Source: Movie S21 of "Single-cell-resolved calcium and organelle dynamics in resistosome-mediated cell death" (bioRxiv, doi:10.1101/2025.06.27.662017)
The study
The authors switch on a plant immune receptor pathway in Nicotiana benthamiana leaves and film what happens inside single epidermal cells. Leaves transiently express the sensor receptor Rpi-blb2, the helper receptor NRC4 and a copper-inducible pathogen effector, AVRblb2. Copper, given two days after agroinfiltration, turns on the effector and so activates NRC4.

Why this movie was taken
It follows the nucleus and cell compartments in one field of leaf epidermis. Confocal time-lapse, four panels: merge (top left), BFP-NLS (cyan, top right; blue protein with a nuclear localization signal), NRC4-GFP (yellow, bottom left) and propidium iodide (magenta, bottom right; a dye used here to detect dead cells by staining of their nuclei). The printed clock (h:min:s) runs from -00:14:29 to 00:38:09; zero is a reference point chosen from the NRC4-GFP signal, not the time of copper addition. Many frames are repeats. The frame interval is not stated. Scale bar 20 µm.

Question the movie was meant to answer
How do the nucleus, the distribution of each of the three signals, and the overall shape of the cell change over time after NRC4 activation, if at all?

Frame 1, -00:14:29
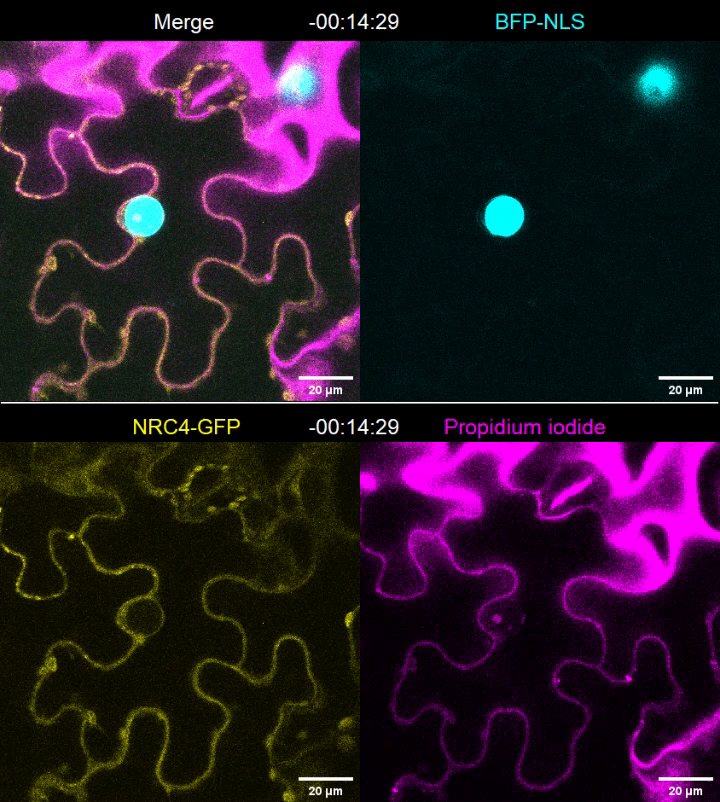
These are leaf pavement cells, interlocked like jigsaw pieces, each with a large vacuole pressing a thin layer of cytoplasm against the wall. Rpi-blb2 senses the effector AVRblb2 and signals to the helper NRC4. From other work, activated NRC4 assembles into a resistosome at the plasma membrane, where it is thought to let calcium in and drive cell death. The experiment asks how that process reaches the nucleus and the rest of the cell.

For now, the central cell looks intact. BFP-NLS is concentrated in a smooth, round nucleus about 15 µm across, with almost none detectable in the cytoplasm, so nuclear import and the envelope are holding. NRC4-GFP follows the thin peripheral cytoplasm and rings the nucleus but is largely absent from its interior. It is mostly continuous, with a few brighter spots along some borders, too little to call activation. The vacuole stays dark, and the lobes keep their rounded outlines, consistent with turgor.

Propidium iodide mainly outlines the walls, as expected when intact membranes exclude it. The broad bright areas near the stoma are probably wall cut at a shallow angle. One faint spot inside the nucleus may be the nucleolus, through slight dye entry or signal bleed-through; the nucleus as a whole is unstained.

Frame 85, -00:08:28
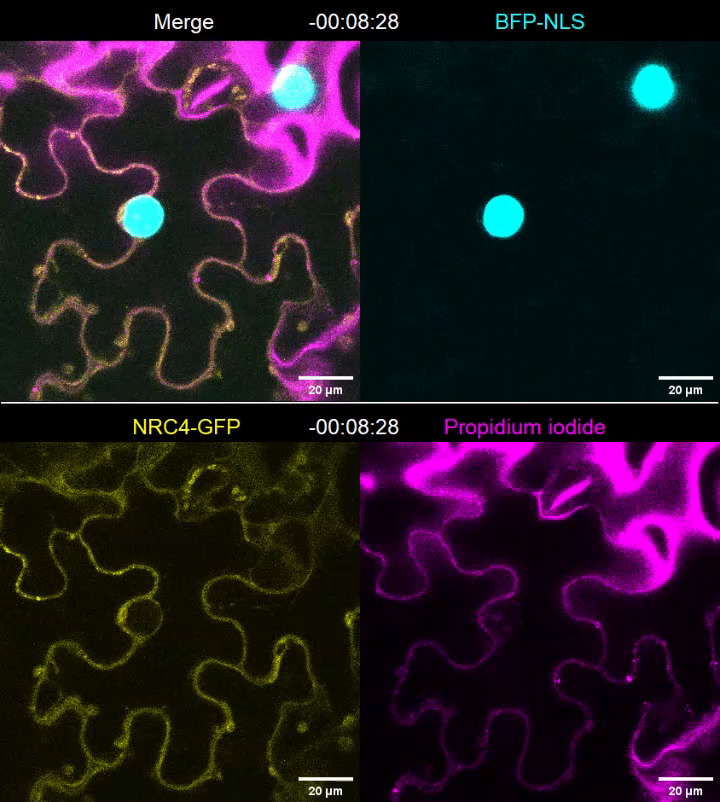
The cells are still alive and mechanically sound in the minutes before the reference point, and nothing yet reads as NRC4 activation. NRC4-GFP still lines the peripheral cytoplasm and rings the central nucleus as a mostly continuous signal. Its thicker patches shift along the borders, including a new one in a lobe on the right, and fine strands come and go. That suggests continued cytoplasmic streaming, probably actin–myosin driven, rather than resistosome clustering.

The neighbouring cell's nucleus, beside the stoma, sharpens and shifts by a few micrometres while the central nucleus stays sharp. It has probably moved in depth, though slight focus drift could contribute; its stronger BFP-NLS signal need not mean more import. Both nuclei retain the marker.

The faint propidium iodide spot in the central nucleus fades instead of spreading, which argues against progressive dye entry. Small puncta stand out along some walls, but their identity is unclear. The lobes keep their shape, so turgor appears to hold.

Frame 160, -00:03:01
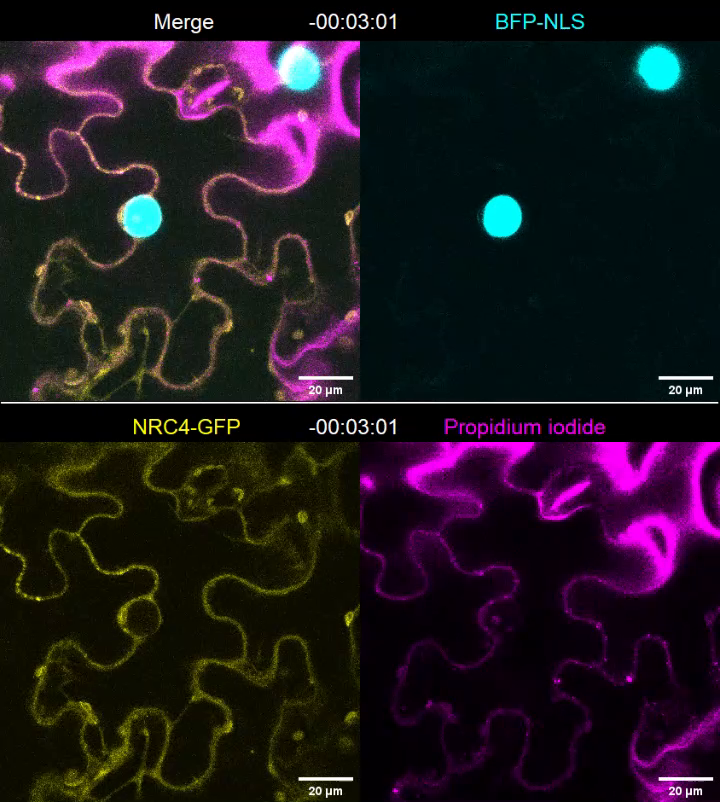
The cells remain alive, and their cytoplasm is still being actively rearranged three minutes before the reference point. Along the lower borders, NRC4-GFP now picks out branching strands across the vacuole. These strands come and go within about a minute, so they are probably actin-supported cytoplasmic channels; they show that NRC4 is carried in moving cytoplasm, with no sustained shift into plasma-membrane clusters. Rounded, NRC4-edged bodies along the walls may be plastids wrapped in cytoplasm.

The nucleus beside the stoma travels steadily, about 7 µm in five and a half minutes, while the central nucleus and the walls stay put. The nucleus itself is therefore moving laterally, probably along actin, and drift cannot explain it. Both nuclei retain BFP-NLS.

The faint propidium iodide spot in the central nucleus has returned, so its earlier fading was fluctuation and weak evidence about dye entry. The nucleus as a whole remains unstained, and the unchanged lobes suggest turgor is holding.

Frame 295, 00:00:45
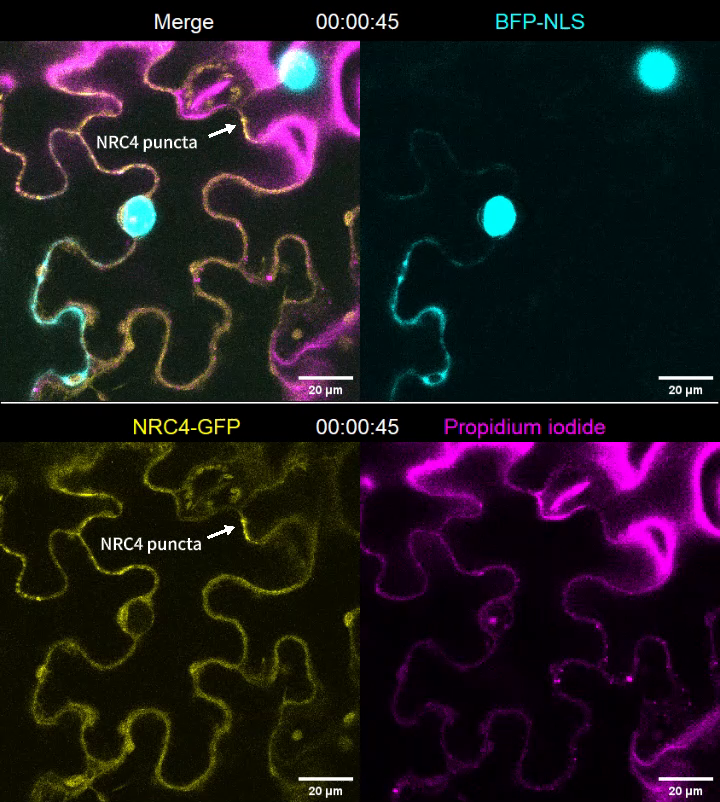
Activation is now reaching the cell interior, with nuclear changes starting before the reference point. The central nucleus shrinks along one axis, narrowing from about 15 to 12–13 µm into an oval, possibly through water loss or a change in cytoskeletal support. A different optical slice could contribute.

About two minutes before zero, BFP-NLS appears in peripheral cytoplasm at the lower left, then brightens and extends faintly upward. It follows the left neighbour's outline and is weak beside the central nucleus, so it probably leaks from that neighbour's unseen nucleus. That would mean envelope failure or lost import there. The central nucleus stays bright, though partial loss could be hidden by saturation.

At zero, NRC4-GFP concentrates in puncta on the border below the stoma, brightening by 45 s, consistent with resistosome clustering. The lower strands thin and the nucleus beside the stoma nearly stops, so streaming may be slowing. Propidium iodide spots brighten in the central nucleus but its nucleoplasm remains unstained, and the lobes hold their shape.

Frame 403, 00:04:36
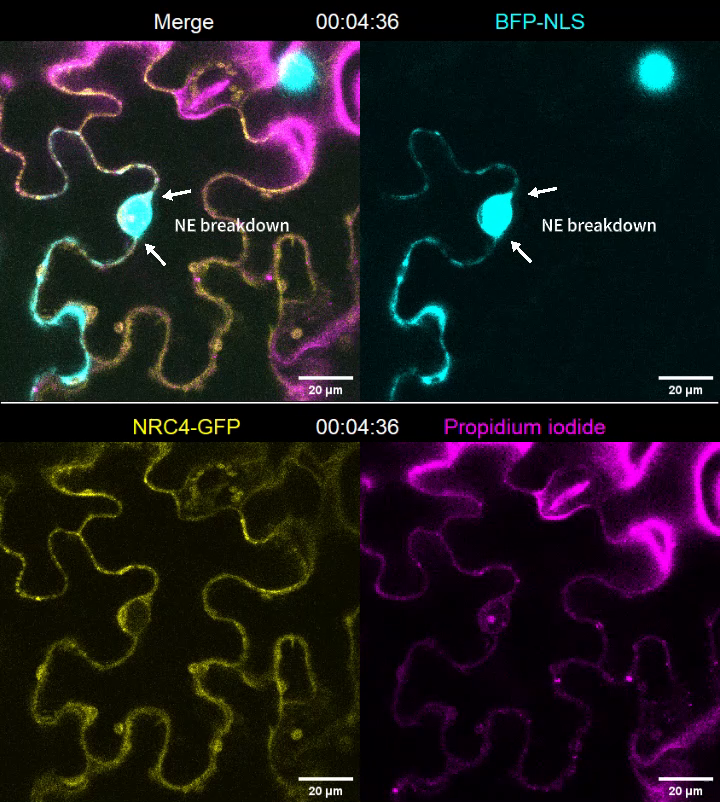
Two neighbouring cells are failing separately, and the central cell's nucleus has just begun to spill. The propidium iodide-stained wall runs around the left side of this nucleus, and only thin cytoplasm lies between the nucleus and the central vacuole, so it belongs to the central cell. From 45 s to about 4 min the left cell's peripheral cytoplasm nearly doubles its BFP-NLS, while the central cell's far borders gain none. That leak therefore comes from the left cell's own nucleus, probably out of the focal plane.

Meanwhile the central nucleus narrows further, to about 11.5 µm. Between 4:17 and 4:30 bright points abruptly extend from both its ends into cytoplasm along the wall. This fits the labelled envelope breakdown, with marker entering the cytoplasm wrapped around the nucleus, though deformation may contribute. In a companion recording of another dying cell, a nuclear-envelope marker fades and scatters into fragments within ten minutes of zero.

NRC4-GFP stays beaded along the upper borders and rises only slightly inside the nucleus. The lumens of both cells still exclude propidium iodide, and the lobes hold, so nuclear failure precedes a grossly leaky plasma membrane. The nucleus beside the stoma stays round and strands still shift in the lower cells, so the response is not synchronous.

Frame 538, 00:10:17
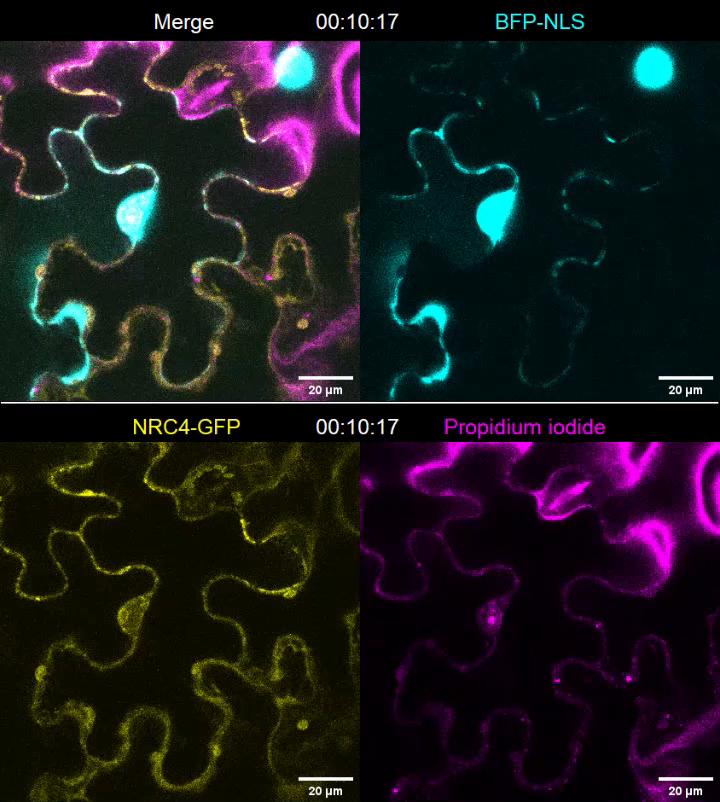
The central cell's opened nucleus now feeds BFP-NLS into its own cytoplasm, and next door the left cell's tonoplast gives way. By 5:15 the marker faintly lines the central cell's opposite border, by about 6 min more distant lobes, and by 7–8 min its lowest lobe. This outward spread, starting within a minute of the labelled breakdown, points to the central nucleus as the source; the nucleus beside the stoma stays round and bright. The bright points merge into a wedge with a flat face toward the vacuole, probably cytoplasm held against the nucleus by the tonoplast.

NRC4-GFP signal inside the nuclear area roughly doubles between 4:36 and 10:17. NRC4 is normally kept out, so the envelope probably lets large proteins in as well as out, although overlying cytoplasm contributes. Propidium iodide also rises there, as brighter structures rather than whole-nucleus staining.

The left cell's lumen is still dark at 10:04 but hazy with BFP-NLS at 10:17, while the marker leaves its border below the nucleus. Vacuole rupture, mixing cytosol with sap, is the likely cause, though cytoplasm shifting into the optical plane is not yet excluded. NRC4-GFP stays along that border. Both cells keep their lobes, so internal compartments fail before gross collapse.

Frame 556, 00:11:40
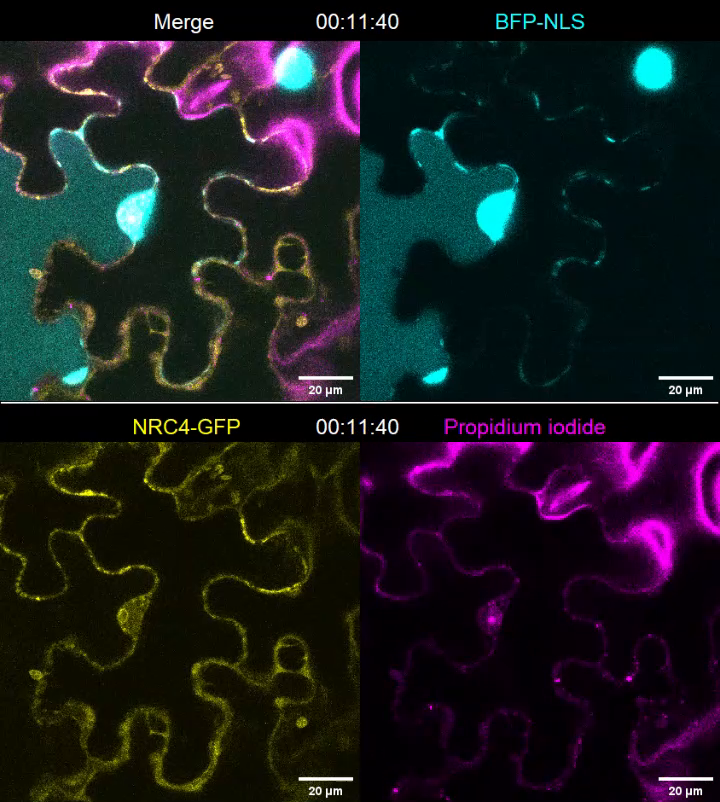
The left cell has lost its vacuolar barrier, and its cytosol is mixing with the sap. BFP-NLS haze intensifies first in the lower part of this cell, then fills its lumen almost evenly by 10:49, about half a minute after it appeared, and holds steady to 11:40. That makes tonoplast rupture far more likely than a shift in optical plane. Peripheral cytoplasm empties unevenly: one lower pool shrinks and disappears by 11:40 while another persists, so mixing is incomplete.

The marker stops sharply at the cell's outline and does not lose brightness, so the plasma membrane still seems to retain protein, though the wall may help. Propidium iodide does not enter this lumen either. The signal in the NRC4-GFP channel rises only faintly there, so most NRC4 is probably membrane-bound, or dimmed by acidic sap.

The central cell's nucleus stays bright against the wall and its own vacuole stays dark, so tonoplast failure has not crossed the border even though that nucleus is already leaking. Neighbouring lower cells keep remodelling NRC4-labelled strands, the nucleus beside the stoma remains round, and the lobes keep their shape.

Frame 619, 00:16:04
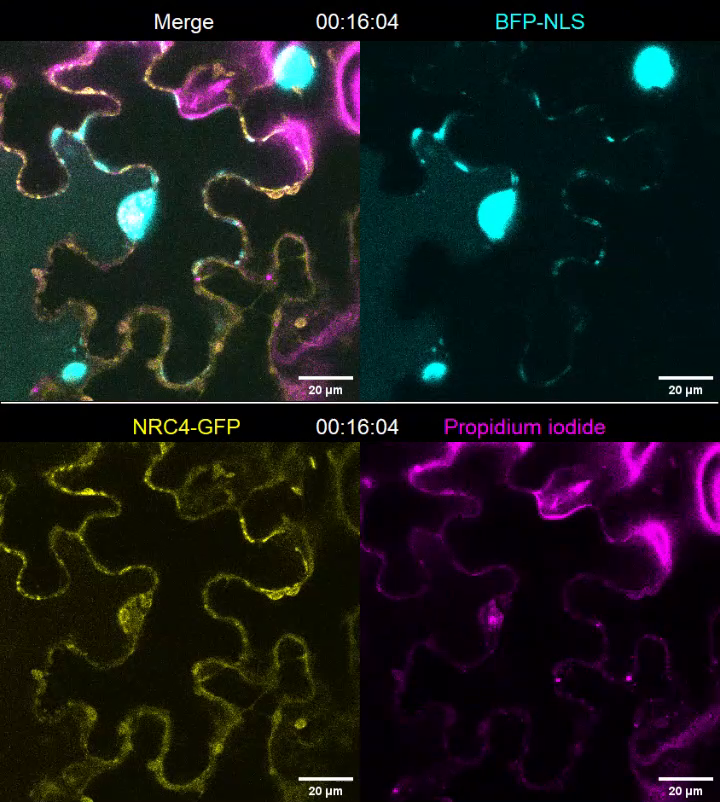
The left cell's plasma membrane is now becoming permeable, three to four minutes after its tonoplast ruptured. Its BFP-NLS haze stays level until about 13:00, then loses more than half its strength by 14:40. From about 13:50 a faint propidium iodide haze appears in the same lumen and keeps rising, while the central cell's lumen stays dark. Protein leaving as dye enters is best explained by holes in the plasma membrane, with the escaped protein diluted in the apoplast; neighbours' vacuoles do not fill with it. Proteolysis or acid sap may add to the loss, but bleaching alone would not start so abruptly.

The cell's remaining cytoplasm breaks into separate clumps. The lower BFP-NLS pool rounds into an oval with small droplets beside it, and the strip along the border above the central nucleus pinches into patches, as expected of cytoplasm no longer spread thin by an intact tonoplast.

The central cell is also changing: its thin BFP-NLS-labelled periphery resolves into beads, though its vacuole still excludes the marker and its nuclear area stays bright. The lobes hold, probably supported by the wall, and the lower-right cells rearrange transvacuolar strands, so they still have working vacuoles.

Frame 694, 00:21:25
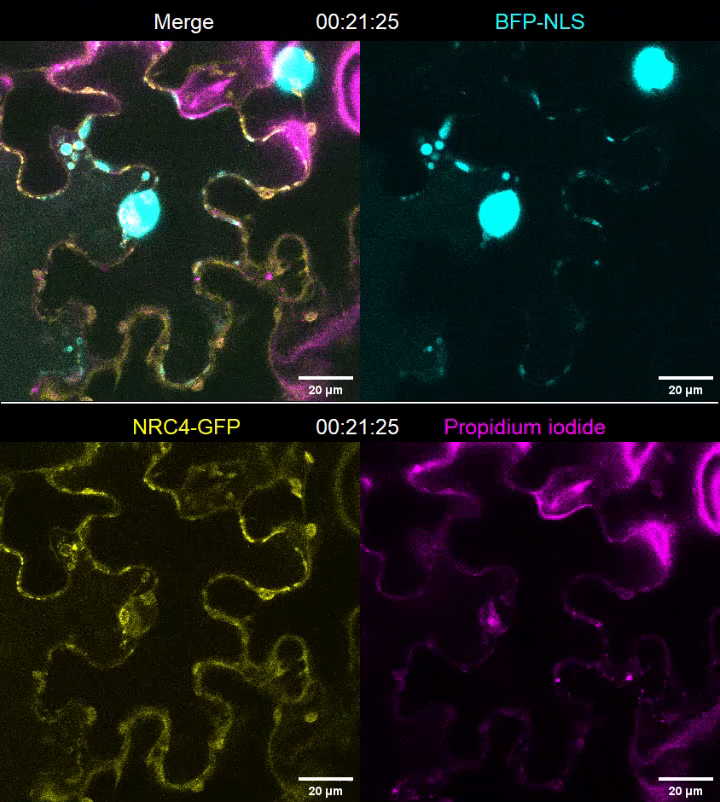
The left cell's remaining cytoplasm is separating into rounded, probably membrane-bounded droplets, and at least one appears to burst. Between 16:04 and 16:55 the lower BFP-NLS oval abruptly gives way to a dim, diffuse patch with a few small droplets. Rupture into the sap fits best, though movement out of the optical slice is possible. By 18:00 the pockets in the upper lobe have become several spheres, with NRC4-GFP at or around them, and the remnant above the central nucleus has pinched into a bead. Membrane tension, no longer opposed by an organized cytoskeleton and tonoplast, probably drives the rounding. Propidium iodide keeps accumulating in this lumen as the BFP-NLS haze fades, so its plasma membrane remains leaky.

In the central cell, the BFP-NLS-filled body loses its pointed end, rounds up and enlarges slightly, bulging toward the vacuole. Propidium iodide and NRC4-GFP concentrate on its wall side, leaving the vacuolar side filled mainly with BFP-NLS. It is therefore probably a shrunken nucleus plus a pouch of cytosol held in by the tonoplast.

The central vacuole still excludes marker and dye, and the lobes hold. Lower-right cells continue remodelling strands and the nucleus beside the stoma stays largely round.

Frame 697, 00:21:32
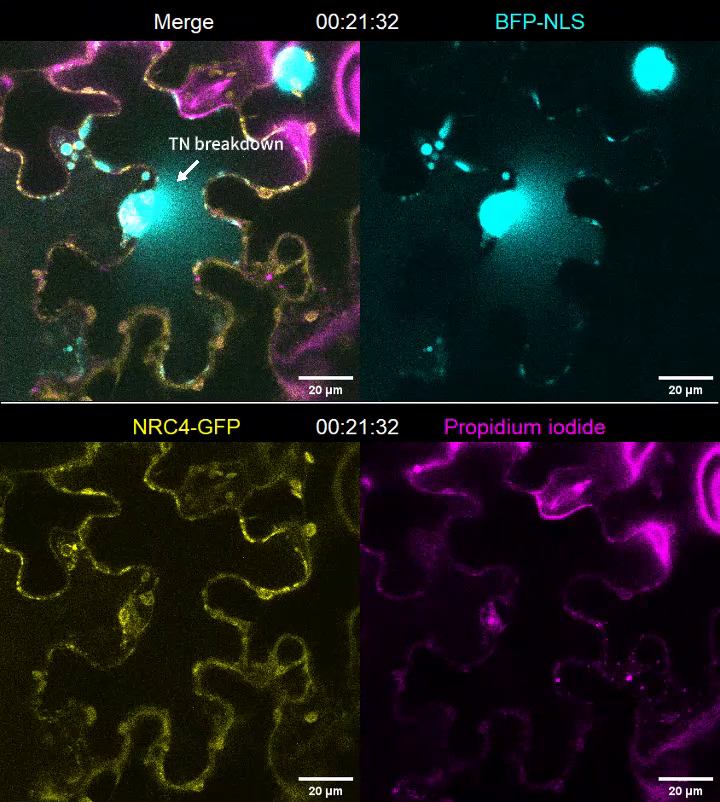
The central cell is now losing its own vacuolar barrier, about eleven minutes after the left cell. Within 7 s, BFP-NLS bursts from the vacuolar face of the rounded nuclear pouch into the dark sap and falls off smoothly over roughly 40 µm, as expected of small protein diffusing freely. The label "TN breakdown" presumably means the tonoplast. Because this cell's peripheral cytoplasm held little marker, the nucleus and the cytosol pooled around it are probably the main source.

The cloud respects the neighbouring lobes and does not brighten the left cell's lumen, so the wall and membranes between the two cells still separate them. Their compartments failed independently rather than by one cell spilling into the other.

NRC4-GFP stays at the periphery and around the nucleus, and the lobes hold. Propidium iodide still marks only structures within the nuclear area; the sudden flood of BFP-NLS adds nothing to the propidium iodide signal in the lumen, so the dye has not entered and BFP does not bleed into that signal. Internal membranes again fail before the cell's shape does.

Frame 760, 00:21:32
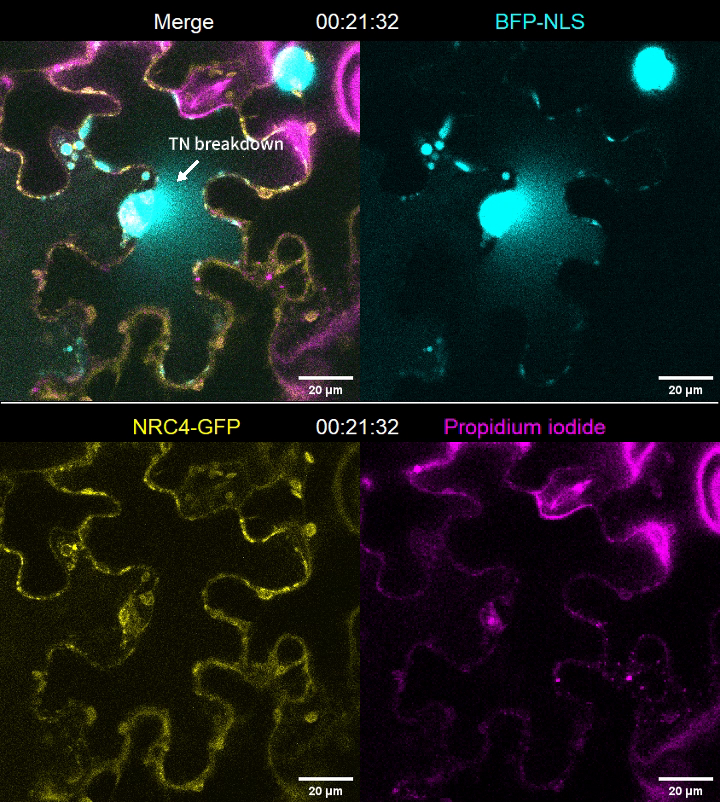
The system has not advanced: the clock stays at 00:21:32 and the movie holds a single time point, so the stillness says nothing about whether the central cell's collapse has paused. Slight differences in faint propidium iodide and NRC4-GFP signal are no larger than compression flicker and do not report dye entry or NRC4 redistribution.

The held moment does support the earlier reading of tonoplast failure. BFP-NLS is still graded, brightest against the nucleus and fading across the central cell's lumen, so the protein has not had time to mix evenly with the sap. A spread of roughly 40 µm within at most about 7 s is plausible for a small protein diffusing in watery sap, perhaps helped by flow. The cloud is one-sided because the nucleus lies against the wall shared with the left cell, so sap is available on one side only; the exact site of the breach in the tonoplast cannot be seen.

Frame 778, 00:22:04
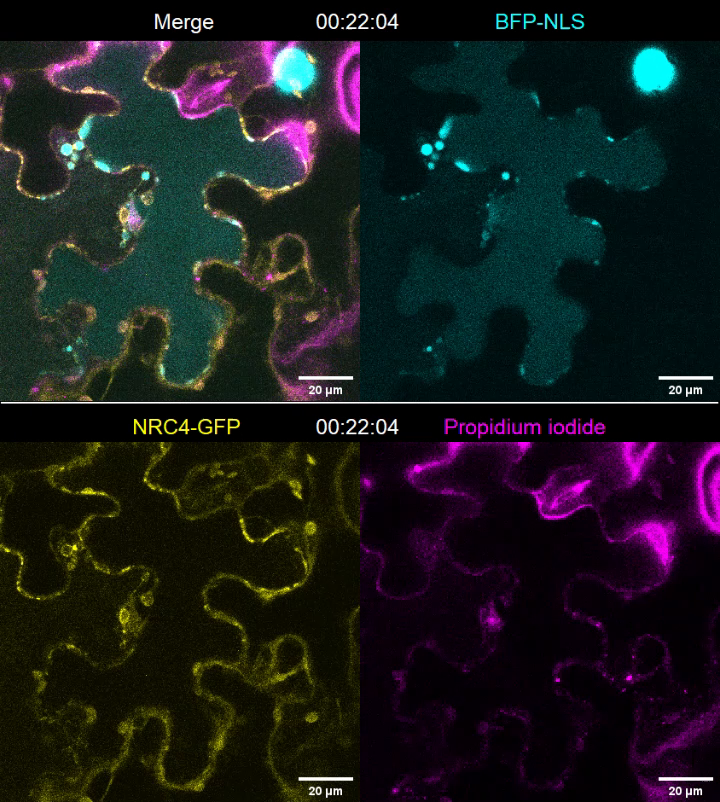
The central cell's nucleus has dumped nearly all its freely diffusing BFP-NLS into the mixed sap within about 30 s of tonoplast failure. By 21:45 the marker reaches every lobe while the nuclear area stays bright; by 21:51 the lumen is nearly even, and by 22:04 the nucleus is a faint remnant. Its envelope must be widely open. Since it had leaked only slowly for 17 min, the tonoplast probably held much of the marker in a pouch around the nucleus until it broke, although rupture may also have finished off a leaky envelope. The haze then dims, probably through mixing in depth.

The filled lumen outlines one lobed cell that abuts the nuclear remnant, as expected if the nucleus was always the central cell's. The left cell does not brighten.

Sharp cell borders argue against gross leakage into neighbours. Bright peripheral pockets and droplets persist, probably sealed by membrane. NRC4-GFP remains on the border and around the nuclear remnant. The propidium iodide structure outlasts BFP-NLS, so it is not BFP bleed-through, but the lumen still excludes the dye. The lobes hold, and the nucleus beside the stoma stays full.

